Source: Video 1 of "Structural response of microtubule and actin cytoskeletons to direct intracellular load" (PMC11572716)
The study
The authors apply calibrated forces inside living Chinese Hamster Ovary (CHO) cells with magnetic tweezers and film how the microtubule and actin cytoskeletons respond.

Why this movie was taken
It is an example of the "creep experiment". A small amount of PEG-passivated ferrofluid was injected into the nucleus about 1 h or more earlier. A magnetic tip close to the cell pulls on it with a constant force of the nN order (creep phase, 10-60 s in these experiments), and the force is then removed (relaxation phase). Microtubules are shown in greyscale, labelled with EGFP-tubulin in a stably expressing line; no drug treatment is mentioned for this movie. Single panel, spinning-disk confocal, 1 s between frames; printed clock 00:00 to 01:09 (min:s). Scale bar 10 µm. The movie was rotated so that the force is horizontal. The side of the magnet and the times of force on and off are not marked, and neither the nucleus nor the ferrofluid is outlined.

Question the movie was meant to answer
What happens, if anything, to the position and shape of the microtubule array when force is applied inside the nucleus and then removed?

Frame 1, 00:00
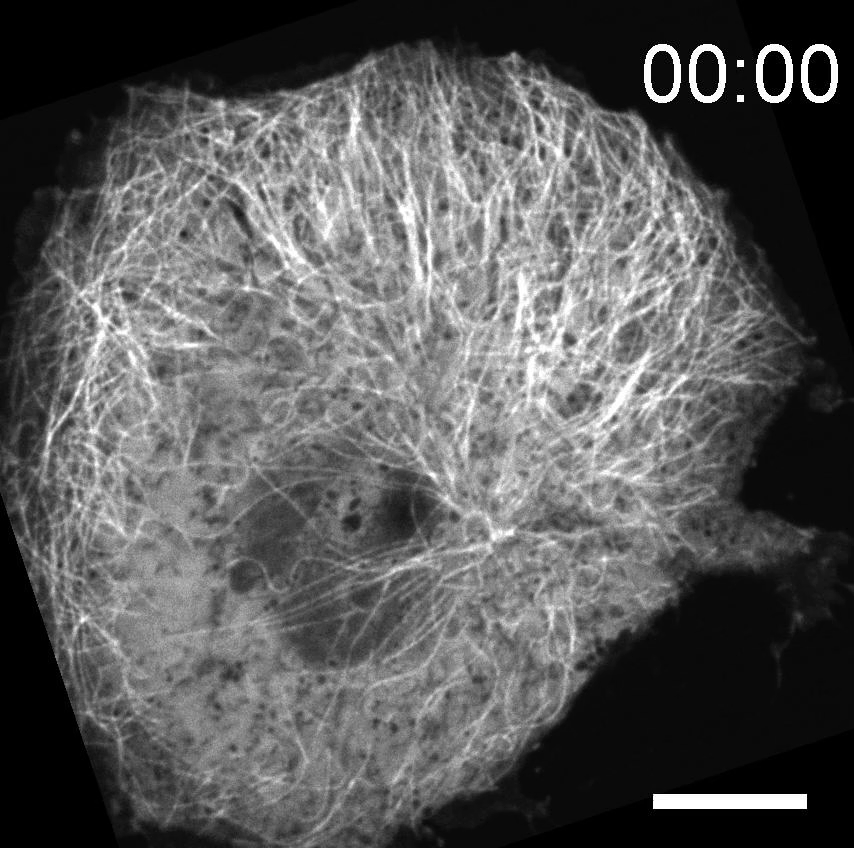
This CHO cell is in interphase, and its EGFP-tubulin microtubules converge on a bright focus at one edge of the nucleus, almost certainly the centrosome. From there they fan out to a dense peripheral meshwork, and several run as a long bundle across the nucleus, which appears as a darker region because it largely excludes tubulin. The haze between filaments is mostly unpolymerised tubulin, and small dark spots are probably vesicles or other organelles.

Such an array normally positions organelles and carries motor traffic. Microtubules are stiff rods that bend and buckle under load, and in other cells they are tied to the nucleus through LINC-complex proteins and motors, and to actin and intermediate filaments. Pulling on ferrofluid inside the nucleus therefore asks whether force passes through the envelope to the centrosome and its microtubules, and whether displacement recovers elastically or persists as viscous flow.

The array is intact, with straight, well-separated filaments over the nucleus beside a few wavy ones, so bends already exist at the start. The darkest patch, at the nuclear end nearest the centrosome, may be the ferrofluid, but that is a guess. One frame cannot show whether force is already on; this is the reference state.

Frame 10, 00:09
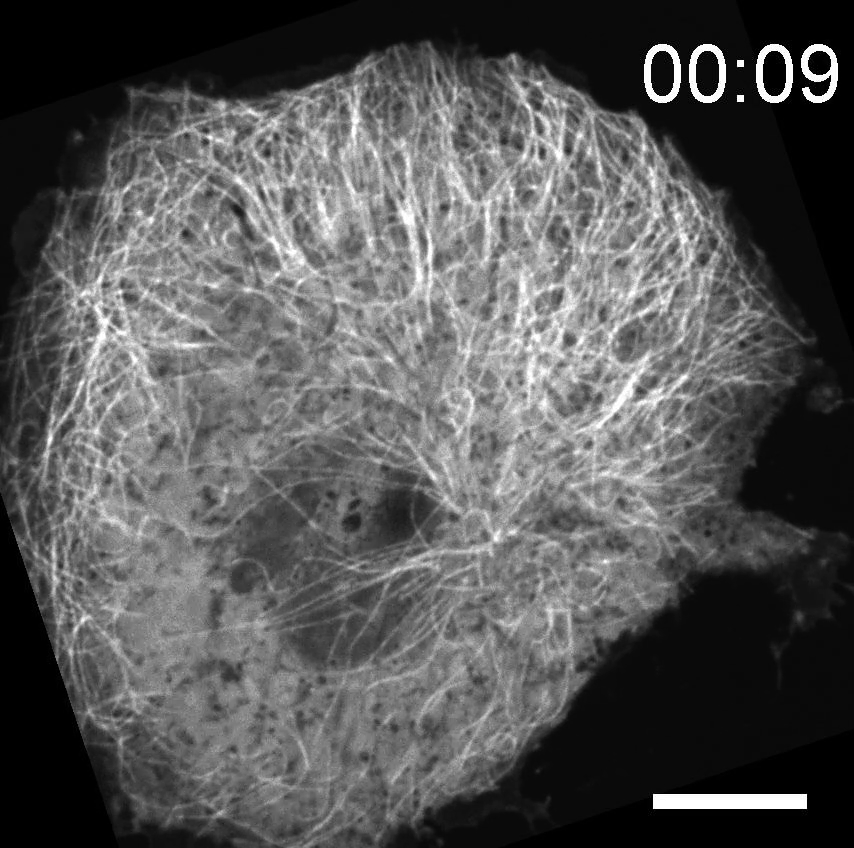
The nucleus and centrosome hold their positions to within about 0.1 µm over these 9 s, so no creep is visible yet. The nuclear outline, its dark internal bodies and the dark patch I guessed to be ferrofluid keep their arrangement, and the cell edge stays put. Either the force is still off or the load so far moves the array too little to see.

Individual microtubules are nonetheless restless. A filament in the aster, roughly 8 µm outward from the centrosome, curls into a tight loop, and a small arch at the trailing side of the nucleus flattens. The S-shaped microtubule beside it, which wraps a round dark body at the nuclear margin, hardly changes, so the bending is filament by filament. With no common direction, it is probably driven by motors and by compression within the cytoplasm. This is the background motion against which any coherent shift caused by the magnet must be judged.

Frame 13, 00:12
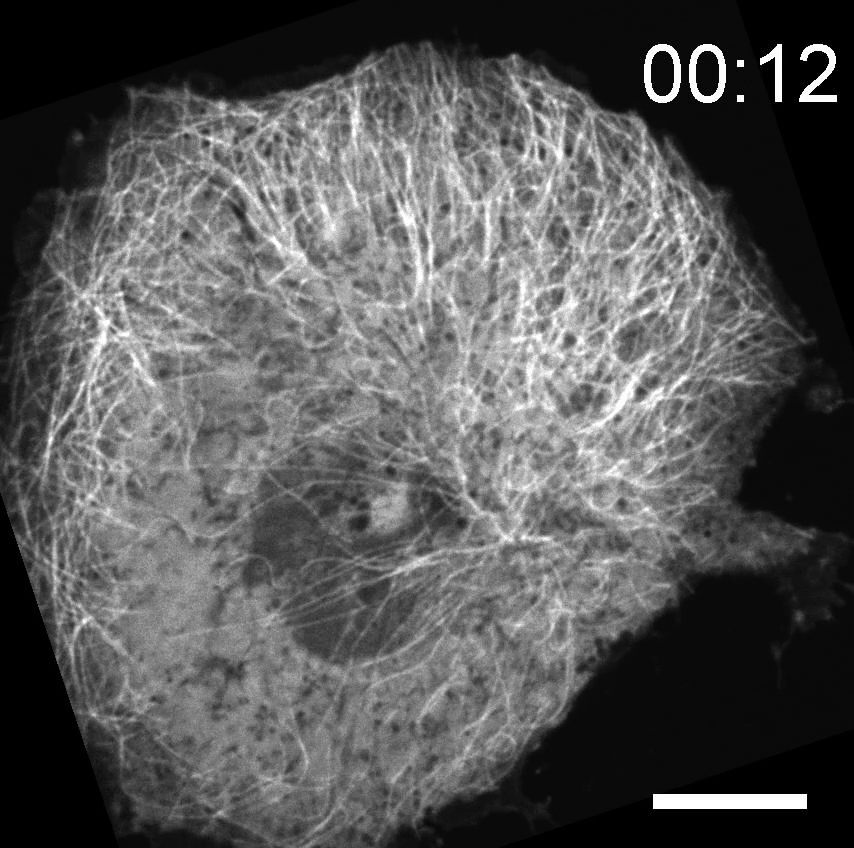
The magnetic pull has probably now switched on. After a quiet first second, the nucleus and centrosome begin a coherent shift between 00:10 and 00:11, from the nucleus toward the cell's short side extension. By 00:12 the centrosome has advanced about 0.7 µm, and the trailing nuclear border and the microtubules crossing it have moved the same way. The motion does not stop at the nucleus: microtubules 10 to 18 µm from its centre, beside it and on the trailing side, already shift by about 0.1 µm, while the rim ahead does not measurably move. Force applied inside the nucleus thus reaches the wider array within 2 s, weakening with distance, by pushing, through linkages or through the shared cytoplasm.

The small arc beside the centrosome has disappeared and its filaments now converge more sharply, as if slack had been taken up.

The dark patch shifts about 2 µm forward and shrinks to half its area, as ferrofluid drawn forward and out of the slice might, though it remains unconfirmed. Behind it appears a tubulin-bright area, probably cytoplasm entering a fold or dent in the nucleus; a change in nuclear height within the confocal slice could contribute.

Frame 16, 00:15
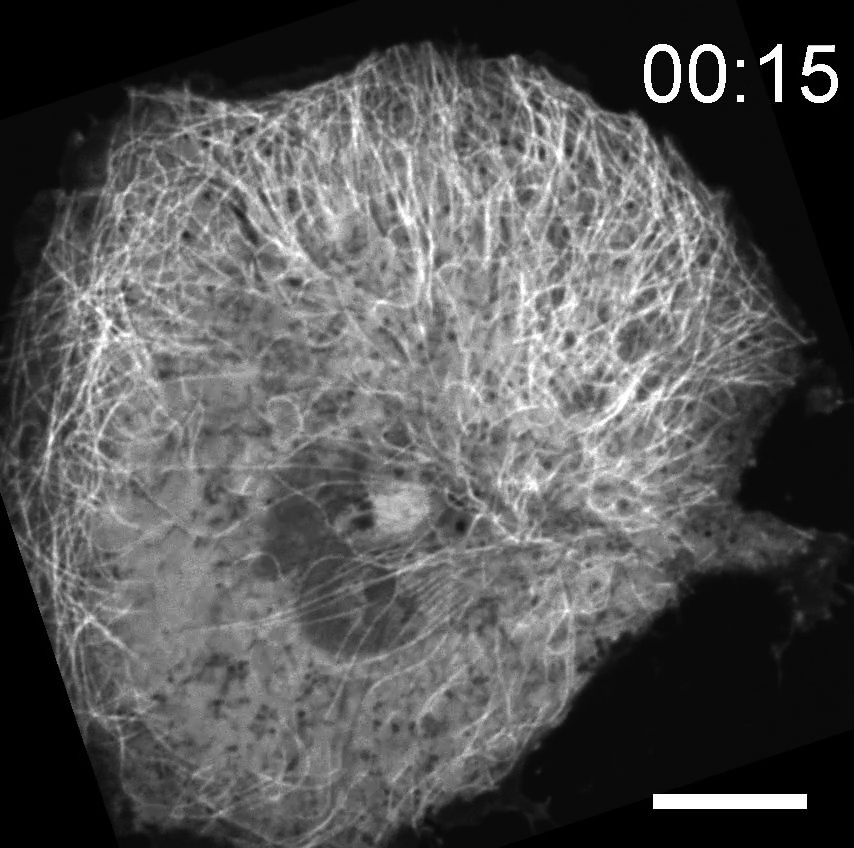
The nucleus keeps creeping toward the short cell extension, so the load is probably still on. Its trailing border moves about 0.8 µm in 3 s. The centrosome advances only about 0.4 µm, more slowly than at the onset, probably reflecting growing resistance from the cytoplasm and cytoskeleton ahead. The array behind the nucleus is being drawn along: microtubules 8 to 15 µm back have now moved about 0.2 µm in total, while the rim ahead still holds.

As the nucleus gains on the slowing centrosome, microtubules between them crumple into short zigzags by 00:14 to 00:15, which looks like buckling under compression. Filaments spanning the nucleus stay comparatively straight, and those on its flank lie more clearly in parallel, suggesting alignment or tension, though some may simply have entered the focal plane.

The tubulin-bright area brightens to about 1.5 times the nearby cytoplasm and grows mainly at its leading side, by about 1 µm, while the dark spots behind it barely move. The dark patch ahead shrinks further. Cytoplasm is probably filling a deepening fold behind the nuclear part being pulled forward, but no ferrofluid can be identified.

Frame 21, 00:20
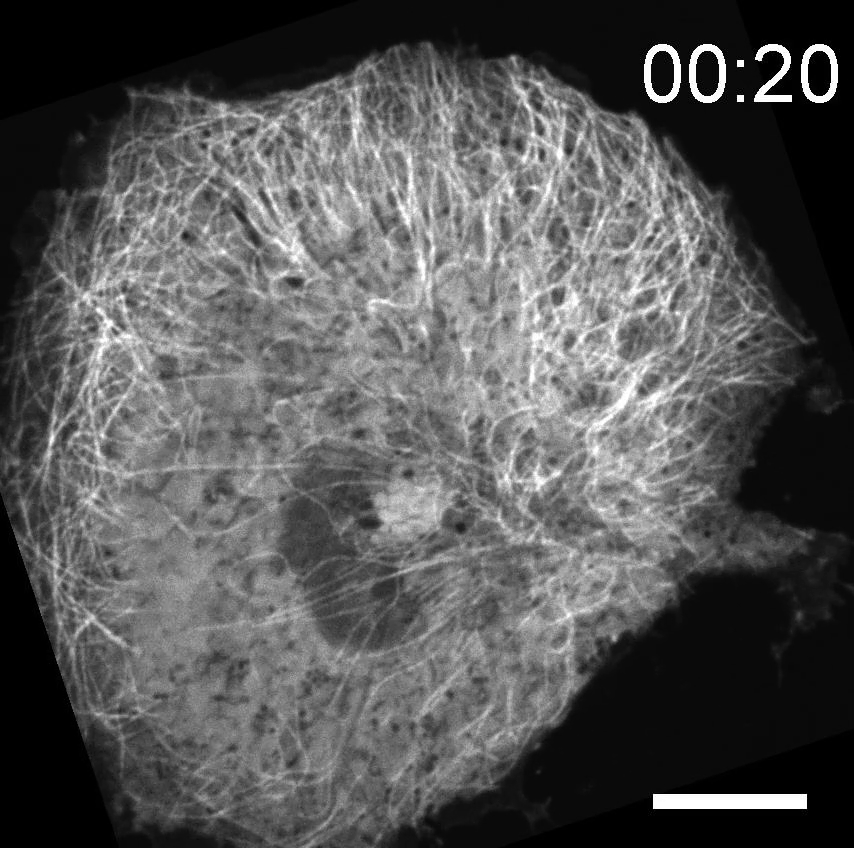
The nucleus is still creeping toward the short cell extension, so the load is probably still on. Its trailing border advances about 1 µm in 5 s, fairly steadily and a little slower than before, as expected if drag and elastic resistance build up against a constant force.

The nucleus is deforming as well as sliding. The tubulin-bright area again expands mainly at its leading side, by just over 1 µm, while the dark spots behind it move only about 0.3 µm and the trailing border closes in on them. The nuclear outline in this slice has shrunk to well under its starting area. This fits a growing fold filled with cytoplasm, but a nucleus tilting or leaving the confocal slice would look similar.

Ahead of the nucleus, the centrosomal focus advances only another 0.3 µm or so and becomes less distinct. Filaments there stay kinked, and more arcs and loops appear beyond it, probably from compression, although some may have entered focus. The long filaments trailing the nucleus stay fairly smooth while the array there is drawn forward, by about 0.25 µm in total at 8 to 15 µm back and 0.15 µm near the far side of the cell. Strain is largest at the nucleus but spreads across the cell.

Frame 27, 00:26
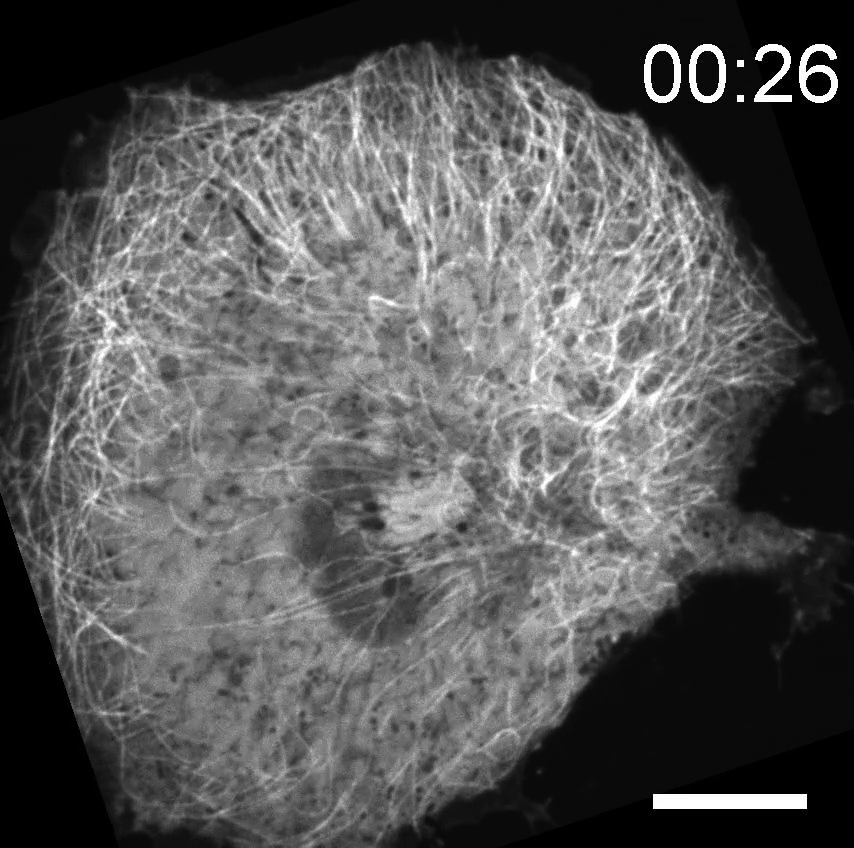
The nucleus keeps creeping toward the short cell extension, so the load is probably still on. The trailing border keeps a nearly steady pace, advancing about 1.1 µm in 6 s, while the dark spots inside move only about 0.3 µm, so the trailing lobe thins. Continued steady creep means that viscous yielding, not a fixed elastic stretch, now dominates.

The tubulin-bright area grows at a similar steady rate. Its leading edge advances about 1.2 µm, most beside and past a dark spot that hardly moves, and fine streaks inside it lie along the pull. Cytoplasm drawn into a stretching, wrinkled fold would fit, as would a tilting nucleus.

Behind the nucleus, one microtubule bows into a deeper arc and a loop near its flank closes, probably slack in poorly tethered filaments, while those across the nucleus remain straight. The S-shaped microtubule at the nuclear margin behaves differently: the bend lying against the nucleus moves with the border while its outer end stays, so its curve is pulled into a long shallow arch, as if caught on or linked to the nucleus.

The arcs ahead crowd and rearrange, and the centrosome can no longer be tracked confidently. The array near the far side of the cell has crept about 0.2 µm toward the nucleus, while the rim ahead holds.

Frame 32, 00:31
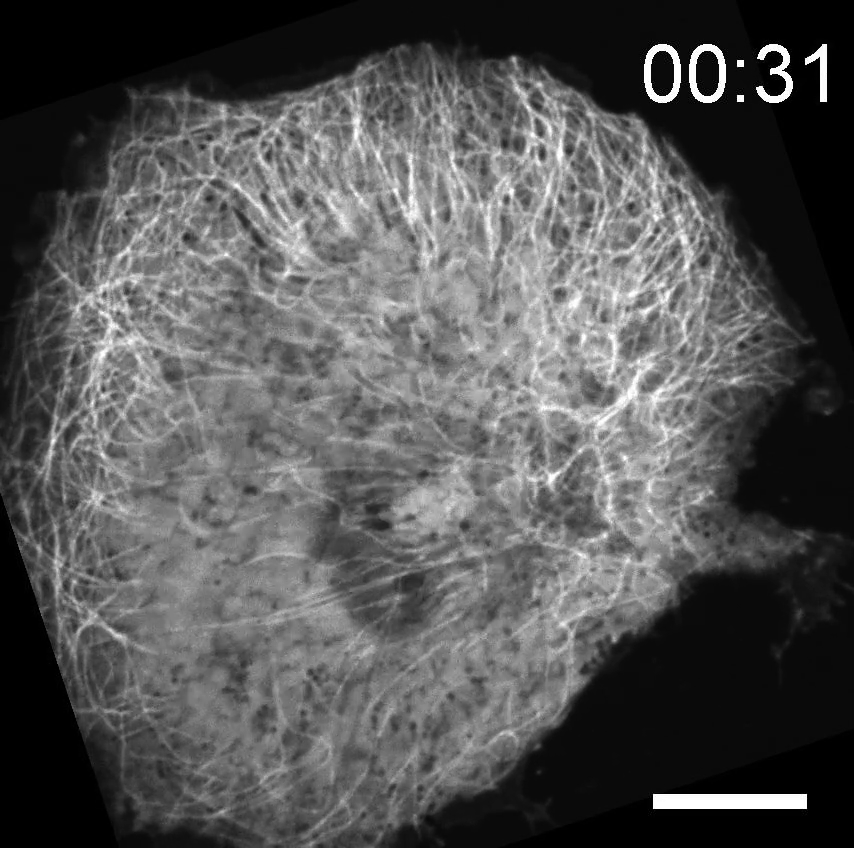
The nucleus keeps creeping toward the short cell extension, so the force is probably still on. Its trailing border advances just over 1 µm in 5 s, no slower than before, and the dark body inside the lobe below the bundle moves about as far. The lobe is therefore being carried forward, not just dented. The dark spots ahead shift only about 0.4 µm, so the nucleus between them and the border keeps thinning.

The tubulin-bright area still advances at its leading edge, by about 0.5 µm, but more slowly than before, and its peak brightness hardly changes. The putative fold may be approaching a limit. The nucleus becomes smaller and fainter in this slice, its outline now under half the starting area, so tilting or a height change is likely.

The straight bundle over the nucleus hardly shifts sideways as the border moves beneath it. It lies close to the line of pull, so it could slide along its own axis unseen; loose coupling is possible but not shown. The arched microtubule behind the border is drawn out further, and a long straight filament appears on the nuclear flank, realigned or newly in focus.

The array far behind the nucleus has now moved about 0.3 µm toward it, up to 0.5 µm closer in, while the rim ahead holds.

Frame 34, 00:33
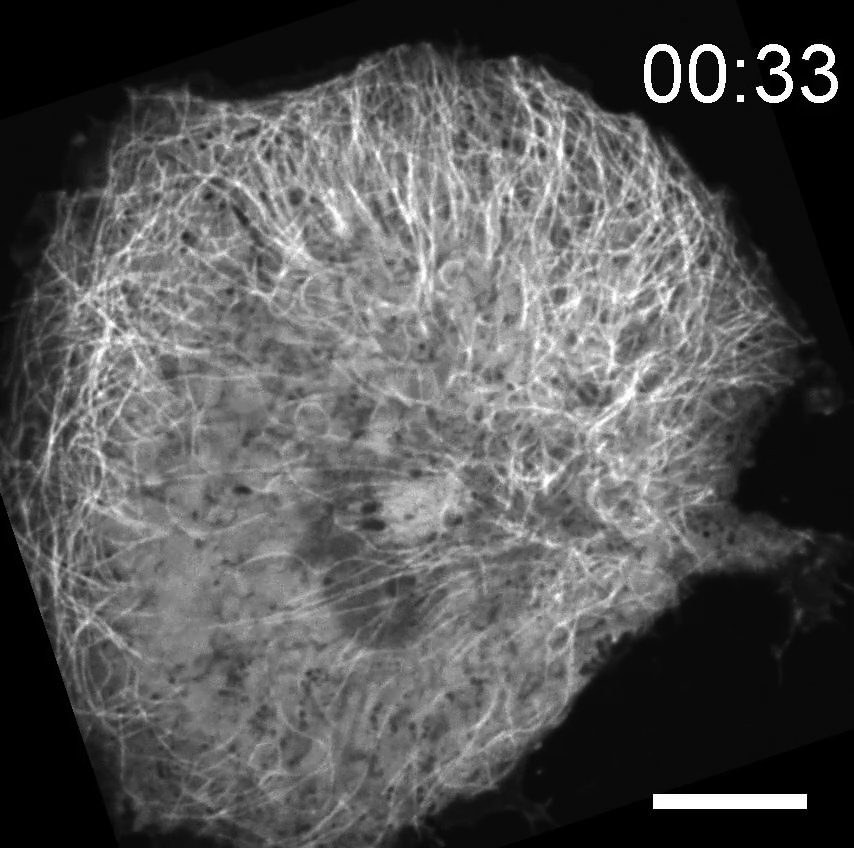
The force has probably just been removed. Between 00:31 and 00:32 the nucleus reverses for the first time and starts back away from the short cell extension. In 2 s its trailing border recoils by roughly 0.7 to 1 µm, the body inside the lobe by about 1 µm, and the dark spots by about 0.4 µm; the tubulin-bright area retreats by 0.5 to 0.8 µm. Most of this happens in the first second. In the same second the microtubule array springs back across the cell, by about 0.1 µm even far behind the nucleus, so elastic energy was stored in the wider cytoskeleton as well as near the nucleus. Only about a fifth of the nuclear creep is recovered so far, and whether the rest is slow or permanent is still open.

The tubulin-bright area stays compact and bright, so the putative fold has not closed.

Ahead of the nucleus, the thick microtubule bundle barely retreats, while curled filaments crowd beside it. Behind it, the arched microtubule that followed the nuclear margin during the pull bends into a wave again as the border returns, which supports a link or contact between that filament and the nucleus, though a focal shift could contribute. The rim ahead holds, so this is not a shift of the whole cell.

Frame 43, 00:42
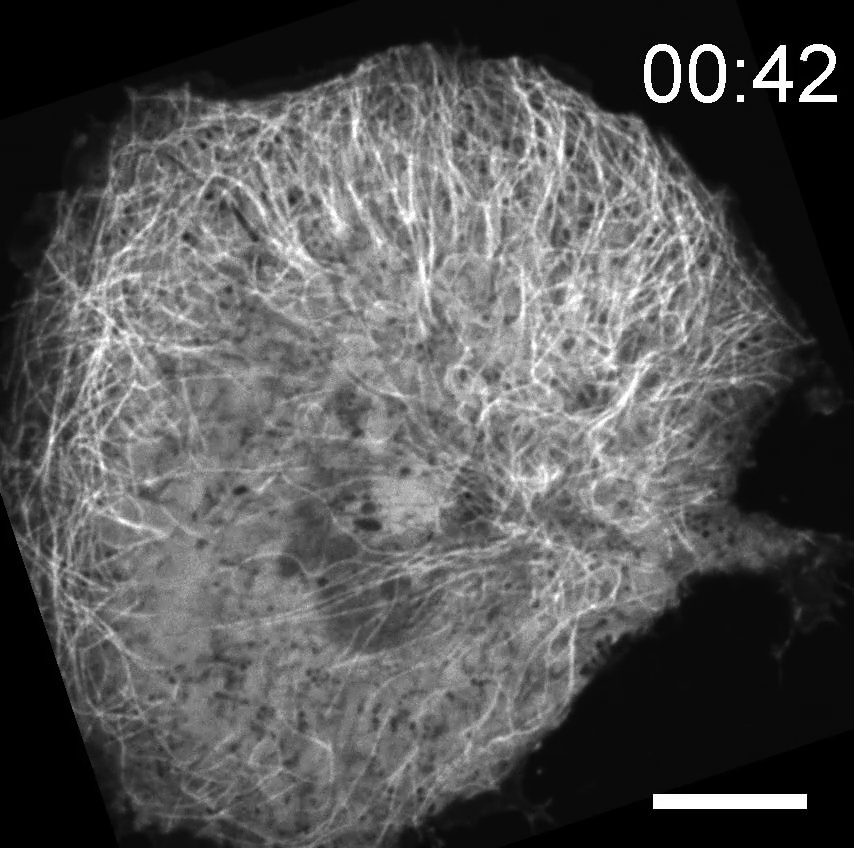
The nucleus is still relaxing away from the short cell extension, but recovery is slowing, as expected once the quick elastic recoil is spent and slower viscous return takes over. Its internal dark spots move back only about 0.3 µm in 9 s, while the trailing border retreats nearly 1 µm. The trailing lobe also becomes more extensive in this slice, and the round dark body at its margin, lost during the pull, comes back into view. The lobe compressed during the pull is probably re-expanding or tilting back. The tubulin-bright area persists, but its leading edge withdraws by about 1.3 µm and it starts to dim, so the putative fold is shrinking.

Ahead of it, a dark zone crossed by fine, net-like microtubules opens from about 00:36. It probably contains part of the nucleus or ferrofluid coming back into the slice, although retreat of the bright area alone could expose it. Just beyond, filaments converge again near a bright focus, plausibly the centrosome, which seems to stay forward as the nucleus backs away.

Microtubules near the trailing lobe remain wavy and sharp bends persist ahead, so the array has not straightened. Far behind the nucleus it has hardly relaxed beyond its first recoil, keeping about half of its 0.3 µm shift.

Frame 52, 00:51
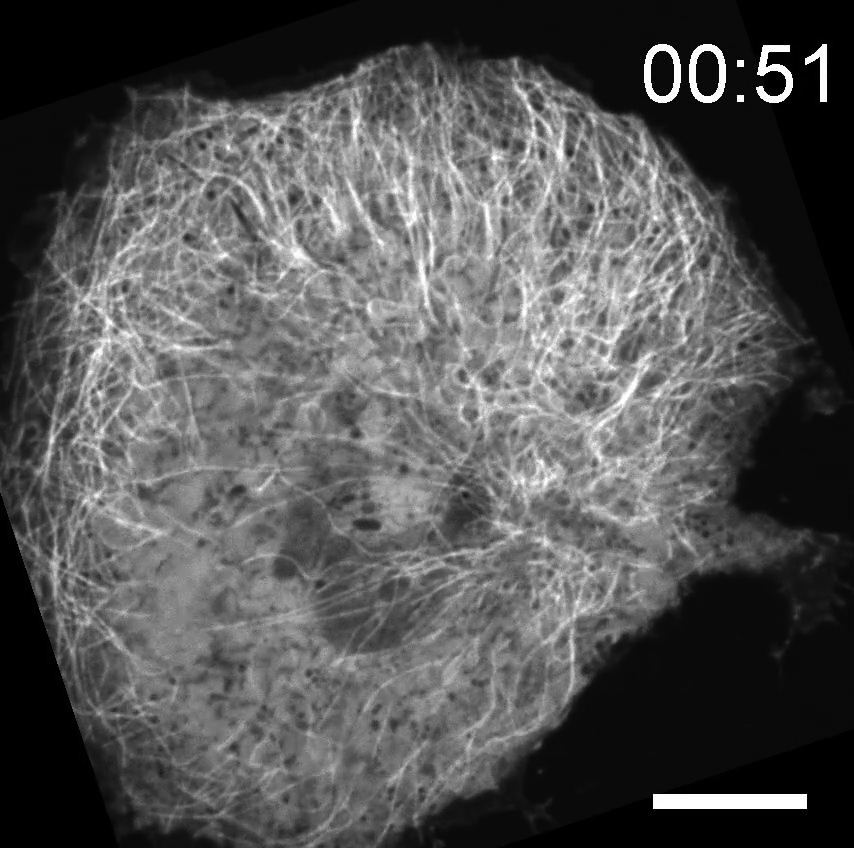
The nucleus has entered the slow tail of its relaxation. Its inner dark spots barely move in 9 s, and the round body at the trailing margin retreats only about 0.3 to 0.5 µm. Most of the elastic energy is probably spent, so much of the remaining displacement is unlikely to be recovered soon.

Shape still changes more than position. The tubulin-bright area draws back almost 1 µm at its leading side and dims steadily, as if the putative fold were emptying or leaving the slice. The dark zone at the leading end becomes larger and darker, and the main nuclear body stands out more clearly, consistent with the nucleus re-expanding or tilting back into the slice.

The array reorganises: from about 00:45, long, fairly straight microtubules fan back over the nucleus from near the dark zone, and the bundle across it splays. Release of compression, regrowth and refocusing could all contribute. Curled filaments beyond the leading end keep rearranging without straightening, probably under motor forces. The wider array has stopped relaxing measurably: far behind the nucleus its remaining shift of about 0.2 µm does not change.

